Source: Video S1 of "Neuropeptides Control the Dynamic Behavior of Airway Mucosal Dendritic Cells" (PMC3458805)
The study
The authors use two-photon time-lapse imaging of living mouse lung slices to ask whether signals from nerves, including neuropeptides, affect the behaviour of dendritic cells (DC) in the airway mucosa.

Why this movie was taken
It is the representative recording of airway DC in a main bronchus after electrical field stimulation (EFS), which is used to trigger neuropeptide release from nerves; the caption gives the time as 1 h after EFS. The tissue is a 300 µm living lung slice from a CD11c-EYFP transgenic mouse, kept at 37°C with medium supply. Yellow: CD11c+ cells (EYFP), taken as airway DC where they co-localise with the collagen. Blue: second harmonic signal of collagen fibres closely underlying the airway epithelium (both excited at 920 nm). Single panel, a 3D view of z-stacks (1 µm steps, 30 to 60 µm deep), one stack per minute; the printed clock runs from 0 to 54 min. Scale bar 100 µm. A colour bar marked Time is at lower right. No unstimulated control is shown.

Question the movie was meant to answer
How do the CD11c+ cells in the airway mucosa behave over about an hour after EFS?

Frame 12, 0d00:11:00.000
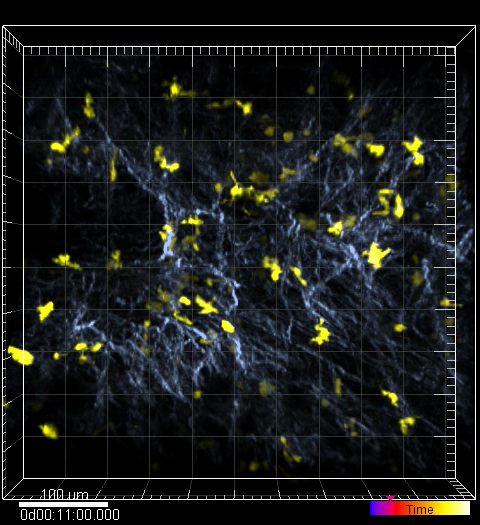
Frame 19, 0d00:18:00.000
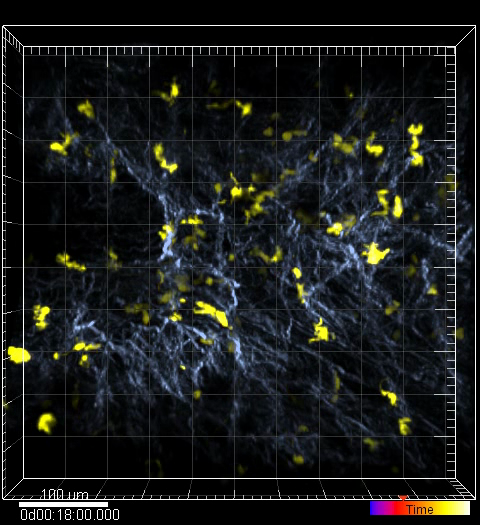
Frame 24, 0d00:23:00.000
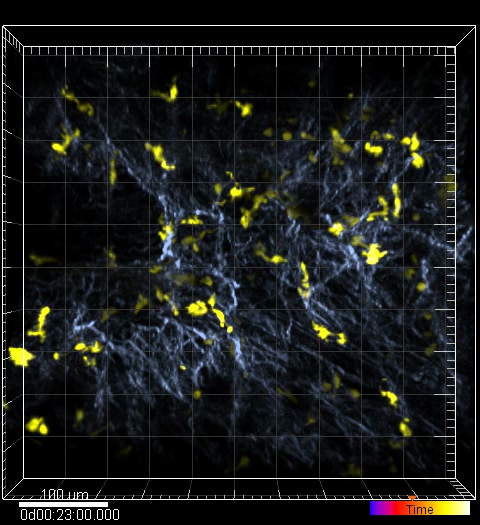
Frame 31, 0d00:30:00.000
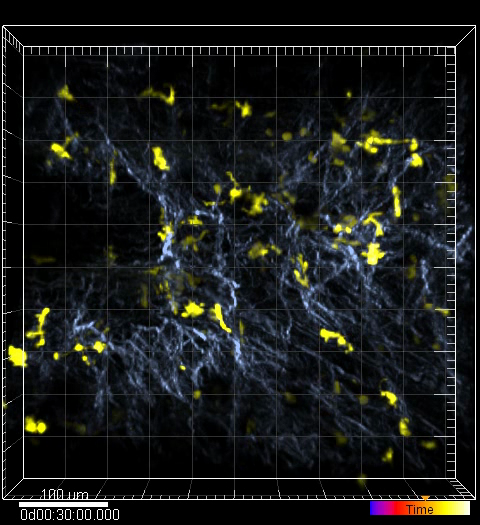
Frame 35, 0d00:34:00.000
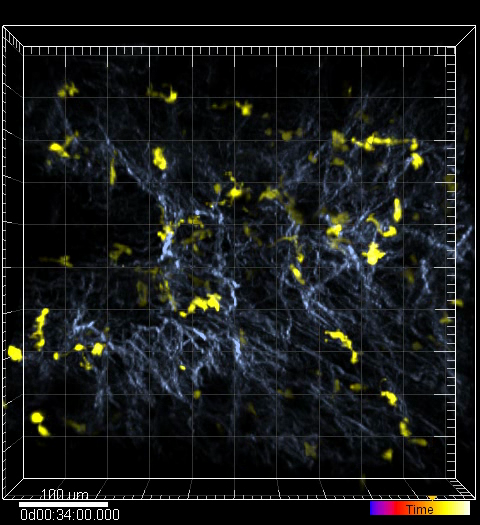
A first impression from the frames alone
Cells may switch behaviour together in time, though not in direction, around 18-24 min. Within a few minutes, several distant cells change mode. The fibre-poor cell stretches and crawls; the cell near the collagen strand sends out a long process by 23 min; the lower-mesh cell sends out the arm that precedes its relocation; the central pair loosens; a bracket-shaped cell opens; a dim upper-mesh cell drops a long process by about 20 min; and a cell at the mesh border changes from compact to a long streak that it keeps. The notes stress uncoordinated direction but never tested coordinated timing. Inference: a shared soluble cue, a slow response to stimulation, or a mechanical or temperature disturbance could produce this. It may equally be chance grouping by an observer, since remodelling is constant.

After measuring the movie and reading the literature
No shared cell switch at 18-24 minutes
Several of the shape changes are real, but 24 tracked airway immune cells show no shared burst at 18-24 minutes; the field as a whole drifts between quieter and busier spells about every 13 minutes in this one movie, for a reason that could not be tested.

The claim is that distant dendritic cells in a stimulated airway slice change behaviour together at about 18-24 min. Its deciding control, an unstimulated slice, does not exist among the paper's movies, and stack timestamps and chamber temperature are unavailable. What could be tested is whether the cells change together.

Some events are real. Of the seven listed, three were clearly seen close to their stated times: a fibre-poor cell stretches, a lower-mesh cell sends out an arm, a bracket-shaped cell opens. A fourth is ambiguous and three were not timed singly.

The shared switch is not found in the cells that could be followed. Across 24 tracks, speed, shape change, and changes in elongation and area show no excess over time-shifted tracks (p=0.22-0.79). The test finds a burst placed in half the cells but is unreliable at 30%, so a minority could still be synchronous. The largest elongation step falls in the window for 3 of 24 cells, as chance predicts. Two facts lean the other way: cells are longest around 20-27 min (p=0.019, but 0.22 after scanning), and three of the five largest elongation steps fall at 19-26 min. Collagen shows slow drift and no jolt.

Yellow turnover in 42 fixed territories, which include dim cells, is not independent. Only 9 of 42 are above their own mean at 10-16 min, then 24 of 42 in the window, 27 at 30-36 and 31 at 42-48 min. The window reaches p=0.03-0.045 at two of three thresholds before correction for choosing it, so it is on a busy side but is not the strongest. The reader may have noticed the end of a quiet spell; that is inference.

The cause of this fluctuation, about 13 min long, is untested. Quiet phases follow apparent video refreshes by a few steps, yet desynchronised, re-encoded surrogates reach amplitude 3.4 at most, against 7.1. It is stronger in dim cells but not absent from bright pixels (p=0.004-0.016 at three-minute lag). The tracks do not show it, though their power for so weak a rhythm was not tested.

The paper gives only mean velocities per cell (Figs 3, 4, 6; Fig 2D shows tracks) and nothing on timing among cells. Constant, spontaneous probing by airway dendritic cells is known (PMC5429620), and single cells switch mode in culture (PMC4491822, PMC10110959). Best reading, about 75%: mostly independent remodelling grouped by eye on a common fluctuation. This applies to one field of one slice.

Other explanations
1. A shared cue makes most cells switch at 18-24 min (about 5%). For: real events, target p=0.03-0.045 at two thresholds. Against: no excess in 24 tracks; window not the strongest. A cue acting on under about a third of cells is not excluded by the tracks.
2. Mechanical or focus jolt at 18-24 min (about 3%). For: slow drift of 0.3 px. Against: no sharp step, collagen gain flat at 1.04-1.05. Depth was judged only through the collagen projection.
3. For the roughly 13-min fluctuation only:
 (a) codec. For: quiet phases fall 3-6 steps after each apparent refresh. Against: 24 desynchronised surrogates encoded four ways gave rhythm amplitude at most 3.4 against 7.1 (variance at most 0.054 against 0.068, a narrower gap). The authors' encoder is unknown, so not closed.
 (b) uneven stack timing, or temperature or perfusion cycling. For: heated, perfused chamber and a field-wide effect. Against: tracks show no common variance (speed p=0.62, shape p=0.50; elongation and area change p=0.12), though their power for a rhythm this weak was not tested. Untested: no records.
 (c) visibility of dim or deep cells. For: dim half p=0.0003, bright half p=0.014; quadrant correlation vanishes at thr 140. Against: bright pixels still p=0.004-0.016 at lag 3; collagen change unrelated.
 (d) biological co-modulation. Not excluded; see novel case.

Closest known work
Nearest opened: PMC5429620 (passages). Same: CD11c-EYFP airway dendritic cells constantly form new, motile, branching extensions. Differs: in vivo trachea, no analysis of timing between cells in the passages read. What is left as new is only the untested field-wide fluctuation.
PMC4491822 (opened, passages): immature dendritic cells alternate fast and slow phases through myosin II. Same: switching without an outside cue. Differs: in vitro, cell by cell.
PMC10110959 (opened, passages): bone-marrow dendritic cells switch among three migration modes. Differs: 2D culture; no synchrony in the passages read.
PMC2583051 (not opened, abstract opening seen): dermal dendritic cells crawl continuously in undisturbed skin.
Veres 2011 Am J Pathol is cited in PMC5429620 but was not found by search and not read. Searches for synchronous leukocyte or dendritic-cell behaviour found nothing matching.

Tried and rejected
Phase correlation on raw collagen gave near-zero shifts throughout because the fixed grid dominates; replaced by masked least squares, whose control recovered a 0.7 px x shift as 0.75 and a 0.5 px y shift as 0.56. First track statistics for speed and shape gave NaN windows and meaningless p values; redone. Square tiles gave target p=0.01-0.02 at 60 px and 0.14-0.15 at 40 px, but cells cross borders; replaced by territories and block shifts. Re-encoding with a shifted refresh adds a spike at the refresh and a sawtooth between, so it could not settle the codec question; desynchronised surrogates were added. In a check one re-encoded surrogate of 16 reached p=0.03. The surrogates inherit noise from the published file and use my codecs. Cells can enter a neighbouring territory. About 73% of yellow area is display-saturated.

